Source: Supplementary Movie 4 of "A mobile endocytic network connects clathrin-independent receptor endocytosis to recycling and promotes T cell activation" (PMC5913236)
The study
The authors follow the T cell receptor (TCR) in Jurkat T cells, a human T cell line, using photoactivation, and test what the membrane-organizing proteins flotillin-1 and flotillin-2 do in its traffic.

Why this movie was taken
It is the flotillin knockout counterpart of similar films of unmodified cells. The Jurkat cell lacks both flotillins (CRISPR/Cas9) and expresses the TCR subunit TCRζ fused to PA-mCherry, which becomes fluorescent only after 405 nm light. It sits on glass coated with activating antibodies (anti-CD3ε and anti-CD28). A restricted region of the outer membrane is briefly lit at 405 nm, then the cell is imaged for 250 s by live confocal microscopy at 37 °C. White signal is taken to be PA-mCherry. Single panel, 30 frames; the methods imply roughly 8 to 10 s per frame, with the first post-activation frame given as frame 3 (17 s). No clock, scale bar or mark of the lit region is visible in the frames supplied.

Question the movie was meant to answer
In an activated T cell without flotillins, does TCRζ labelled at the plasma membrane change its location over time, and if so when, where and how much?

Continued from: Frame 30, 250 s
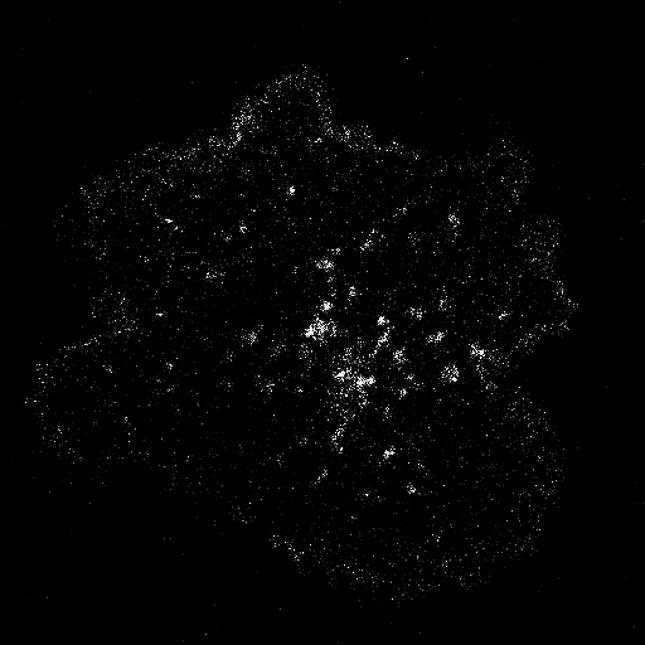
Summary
TCRζ is part of a surface receptor complex that can diffuse in the membrane or be endocytosed, sorted and recycled. Here its PA-mCherry tag was nearly dark at 0 and 9 s. By 17 s, receptors in one lobe of this spread, flotillin-deficient Jurkat cell were fluorescent, densest along the lobe's rim and hazier across the lobe. By 43 s puncta, probably endosomes, lay inside the lobe, and from about 60 s some stood in the adjoining cell body. Surface TCRζ meanwhile extended along the neighbouring shoulders, as lateral diffusion and lamellipodial remodelling would predict. Signal over the centre and far half rose gradually from the first minute, most clearly after 95 s, while the lobe faded. By 207 s the brightest signal was in a central group of puncta. That group then changed between chains, branches and haze up to 250 s, much as a tubulovesicular recycling compartment might, though no marker identifies it. Some vesicles moved outward or sideways, so traffic was not simply inward.

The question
Yes, labelled TCRζ changes location without flotillins. Signal over the lobe and its shoulders falls by about 60% between 60 and 250 s, and signal in the rest of the cell rises by a similar amount. Whole-cell signal stays within about 12% of its 60 s level, so bleaching is not the main cause. Puncta appear within about 10 to 25 s of the first lit frame. A central area covering about 6% of the cell gains steadily, from about 2% of the light-activated signal at 17 s to about 22% at 250 s, and is half-way after roughly two minutes. Most labelled TCRζ is therefore still outside the centre at the end, much of it diffuse or in scattered puncta. The fraction internalised cannot be read directly, because focus, pre-activated reporter, lateral diffusion and out-of-plane membrane all affect it. The companion film of an unmodified activated cell also moves TCRζ from the lit edge to the centre, into a more compact cluster: about 37% of its activated signal ends in a central area of the same relative size. With one cell each, this difference is only a hint. Other work reports that flotillins are not needed for TCRζ endocytosis but help sort it into Rab5 and then Rab11a endosomes and recycle it [PMC6763463], which fits uptake continuing here but is not tested by this movie.

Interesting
First, the central compartment repeatedly reorganises, from compact puncta at 207 s to joined haze at 224 s and bright cores with strands at 250 s, while its share of signal hardly changes late on. It may be a tubular network exchanging TCRζ; I am moderately sure it reorganises, less sure it is tubular. Its puncta look more scattered than in the unmodified cell, perhaps because flotillins help position endosomes; this is tentative. Faster volumetric imaging with Rab11, Rab5 and centrosome markers in many cells of both kinds would test this.

Second, a few puncta stay nearly in place for tens of seconds while others come and go; one in the far half lasted from 95 to 155 s. They may be tethered sorting endosomes. I am fairly sure of the persistence, but not of vesicle identity. Tracking at about one frame per second, with and without microtubule depolymerisation, would help.

Third, TCRζ-dense streaks form where clefts close, notably around 95 to 129 s, and one leaves a compact spot set in from the rim. Refolding ruffles may concentrate receptors or occasionally internalise them; this is tentative. An independent membrane dye, a surface-quenchable label and Arp2/3 inhibition could separate folding from uptake.

